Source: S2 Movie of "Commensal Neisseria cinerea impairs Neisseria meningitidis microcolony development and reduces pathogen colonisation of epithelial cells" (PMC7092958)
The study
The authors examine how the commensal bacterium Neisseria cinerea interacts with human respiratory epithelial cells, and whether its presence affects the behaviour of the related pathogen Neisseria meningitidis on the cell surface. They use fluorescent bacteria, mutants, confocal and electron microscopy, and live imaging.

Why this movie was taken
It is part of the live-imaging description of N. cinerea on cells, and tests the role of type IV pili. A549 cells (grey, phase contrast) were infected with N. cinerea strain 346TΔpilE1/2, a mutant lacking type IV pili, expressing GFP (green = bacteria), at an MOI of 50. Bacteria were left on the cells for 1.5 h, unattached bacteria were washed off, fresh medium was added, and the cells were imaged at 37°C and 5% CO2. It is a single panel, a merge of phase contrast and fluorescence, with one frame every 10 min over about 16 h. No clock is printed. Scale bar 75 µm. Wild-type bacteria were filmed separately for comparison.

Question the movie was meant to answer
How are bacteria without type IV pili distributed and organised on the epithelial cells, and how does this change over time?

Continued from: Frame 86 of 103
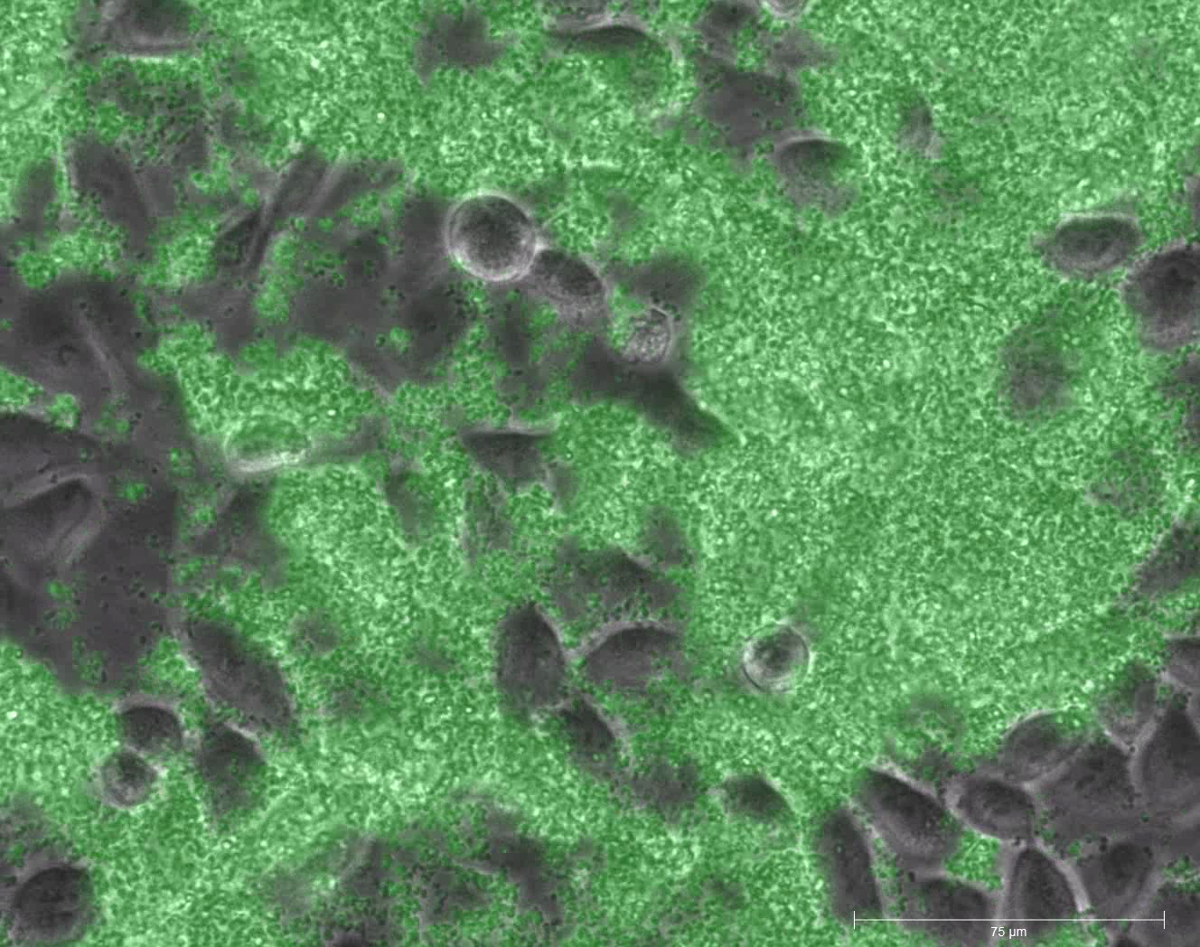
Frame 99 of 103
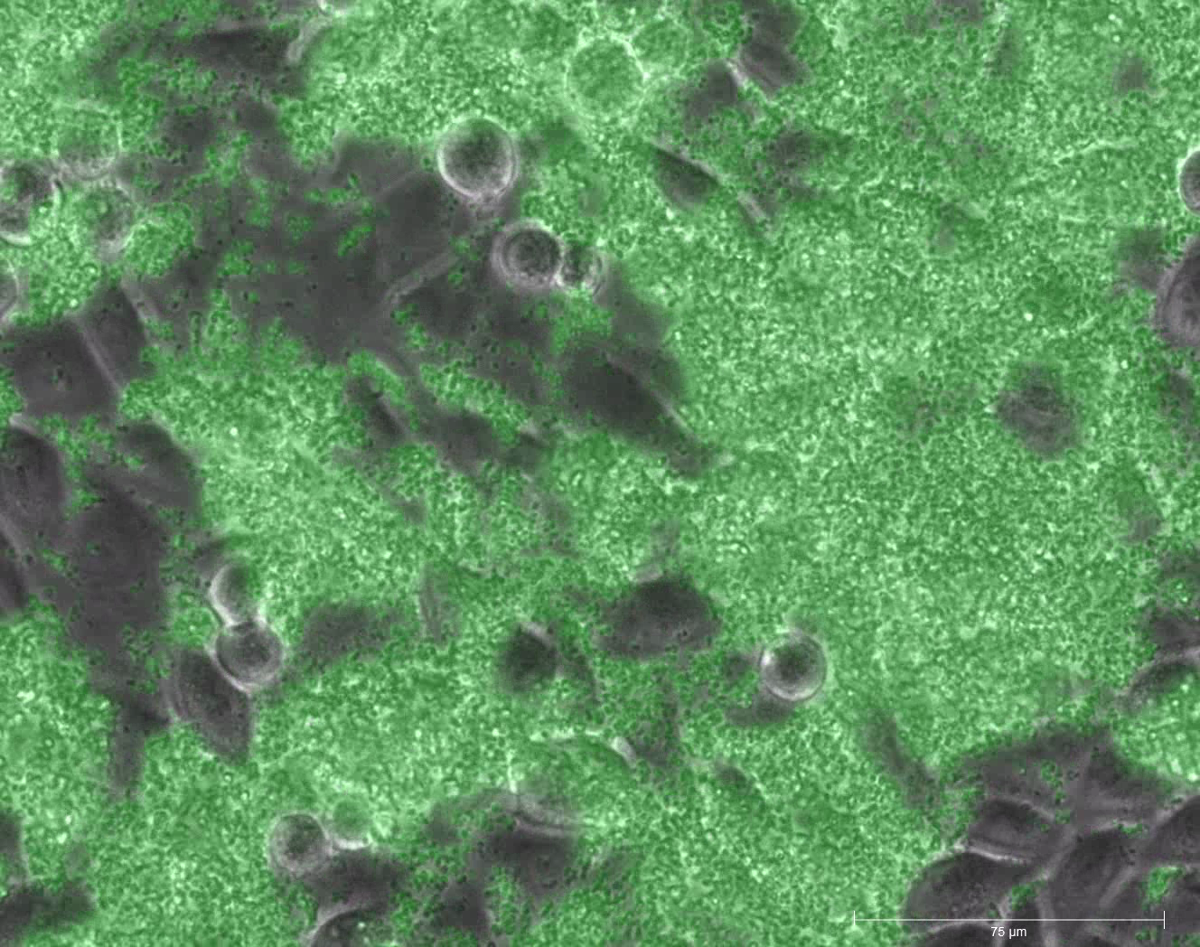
The pilus-less lawn is approaching a plateau. Coverage rises only slightly over 130 min, from about 72% to 78% of the field, and local gains partly offset local losses. Two mats on the left fuse as the covered cell between them flattens, bacteria occupy ground vacated by A549 cells bordering the lower-right group, and the long-open far-left cells begin to gain bacteria. Yet the central island does not keep filling: its small clusters are stretched and scattered, and its middle is barer than before. Host movement is probably redistributing loosely cohesive bacteria, while slower growth or shedding into the medium could also limit the gain. The lawn still forms no compact aggregates.

A549 cells still divide about 16 h after imaging began, most of them carrying bacteria. Covered cells at the upper left and near the lower-left edge each round up and split about 40–60 min later; two more near the top round under the lawn and give way to pairs of smaller outlines. A spindle-shaped cell at the left also rounds and divides. The island's large rounded cell has not clearly divided, so delayed mitosis or weakened attachment now seems likelier than normal mitosis. Most of the epithelium remains attached.

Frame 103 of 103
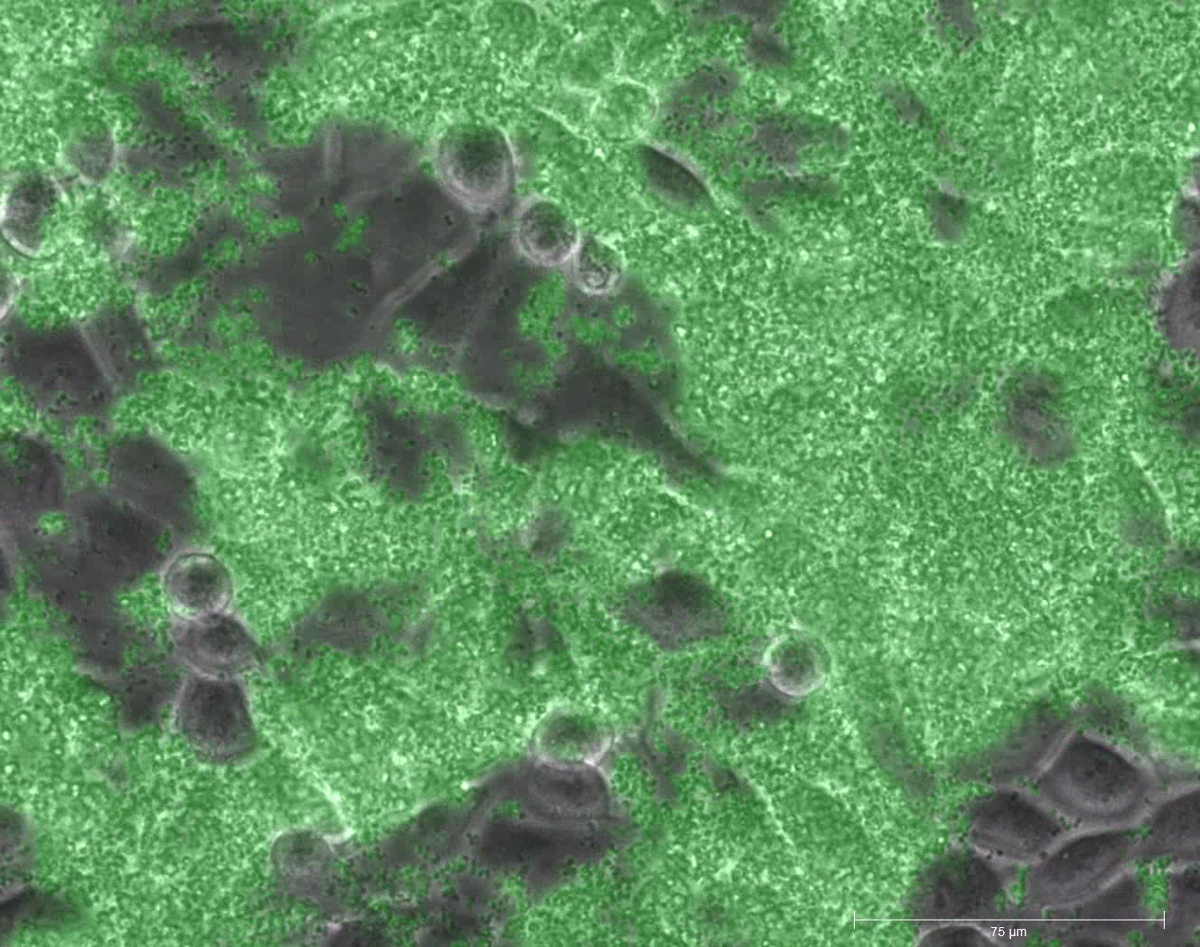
The pilus-less lawn has effectively plateaued, with coverage little changed over these 40 min while A549 cells keep rearranging it. The middle of the central island becomes slightly barer: scattered clusters leave its flat cells and the remaining bacteria lie in fewer patches or along its edges. The far-left cells go the other way and gain bacteria, with local coverage rising from roughly a quarter to two-fifths, so a bare area need not stay bare. Spreading and moving host cells probably carry or shed these weakly held bacteria, though fluid flow could help.

Bacteria-covered A549 cells still enter mitosis. A round one near the top splits into two outlines under the lawn, and one near the lower edge domes up within about 20 min, then appears as two adjoining outlines, probably daughters. Of the earlier left-hand pair, one daughter flattens while the other stays round. The island's large round cell elongates slightly but remains undivided.

Over the whole movie, bacteria without type IV pili stay attached, multiply and merge into a broad, uneven lawn without compact microcolonies. In the companion movies, wild-type bacteria instead build compact, smooth-edged colonies, so the flat lawn probably reflects the loss of pili.

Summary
The commensal *N. cinerea* uses the A549 sheet as a growth surface. At the start of imaging, after 1.5 h of contact and a wash, a sparse population of pilus-less diplococci remains. These founders multiply largely in place, with GFP-positive area doubling about every 40–55 min at first: loose clusters by about 2 h become ragged patches by 4.3 h. Patches begin to meet around 4 h and join into larger mats from about 6 h, when area doubling already takes more than an hour. Mats reach roughly half coverage by 9.8 h and nearly three-quarters by 14 h, then gain little more, ending near 79% (about 17 h by frame count). Crowding, piling up, slower division and shedding could each contribute to the slowdown.

The host reshapes the pattern. A549 cells crawl, round up, divide and flatten, shifting patches, temporarily widening a seam between two mats (about 9–11 h) and thinning bacteria over the middle of a central island after 14 h. Without pili, the bacteria probably depend on growth and passive transport to spread. Some host cells look granular and probably die, but most stay attached and some divide under the lawn.

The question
Bacteria without type IV pili begin as scattered diplococci and small groups (frame 1), grow into loose, flat, irregular patches (frames 14–27), merge into mats (frames 38–60) and end as a broad, uneven lawn with bare host areas (frames 86–103). No compact, rounded microcolonies are evident, and distribution remains patchy to the end.

The movie answers the descriptive question clearly. The companion movies supply the contrast. Wild-type *N. cinerea* alone forms a few compact, smooth-edged colonies that enlarge and fuse but cover only about a fifth of the field at the end. When the two strains share the same cells, the mutant spreads as a flat lawn around compact wild-type colonies, so different host sheets cannot explain the difference. This fits other work in which pili hold *Neisseria* aggregates together and non-piliated *N. cinerea* sorts to the edge of mixed colonies (PMC8263058). Pili are thus not needed for some bacteria to stay attached or for a lawn to form, but probably are for compact microcolonies. The single movies show different founder numbers and the strains carry different fluorophores, so they do not measure binding. Ten-minute intervals cannot exclude brief detachment and resettling, and a flat view hides lawn thickness.

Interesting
1. Some host areas stay sparsely covered beside dense lawn (central and far-left cells, lower-right group; frames 60–103), and the middle of the central island loses clusters. These cells may offer fewer receptors, or their movement may shed bacteria. The far-left cells stay near one-tenth covered until about 14 h, then reach about two-fifths, which argues against a fixed inability to carry bacteria. The pattern is clear, the cause uncertain. Test by tracking host motility, staining candidate receptors and blocking motility.

2. Covered A549 cells round up and divide (a partly covered one at frame 45, then several from frames 69–103), so a heavy load does not stop mitosis outright. Rounding to splitting takes about 30–70 min in three sparsely colonised early cells and about 40–70 min in five covered later ones, so no obvious delay appears in this small sample. One large cell nevertheless stays round for about 4 h without clearly dividing, and the division rate could still change. Test with a histone reporter and uninfected controls, measuring mitotic duration and death.

3. Many isolated cocci look GFP-dim while clustered ones are bright (frames 27 and 60). This could reflect variable expression, reporter loss or metabolic state, but focus and display threshold are equally plausible, so confidence is low. Test with confocal stacks, a second constitutive label and a viability dye.

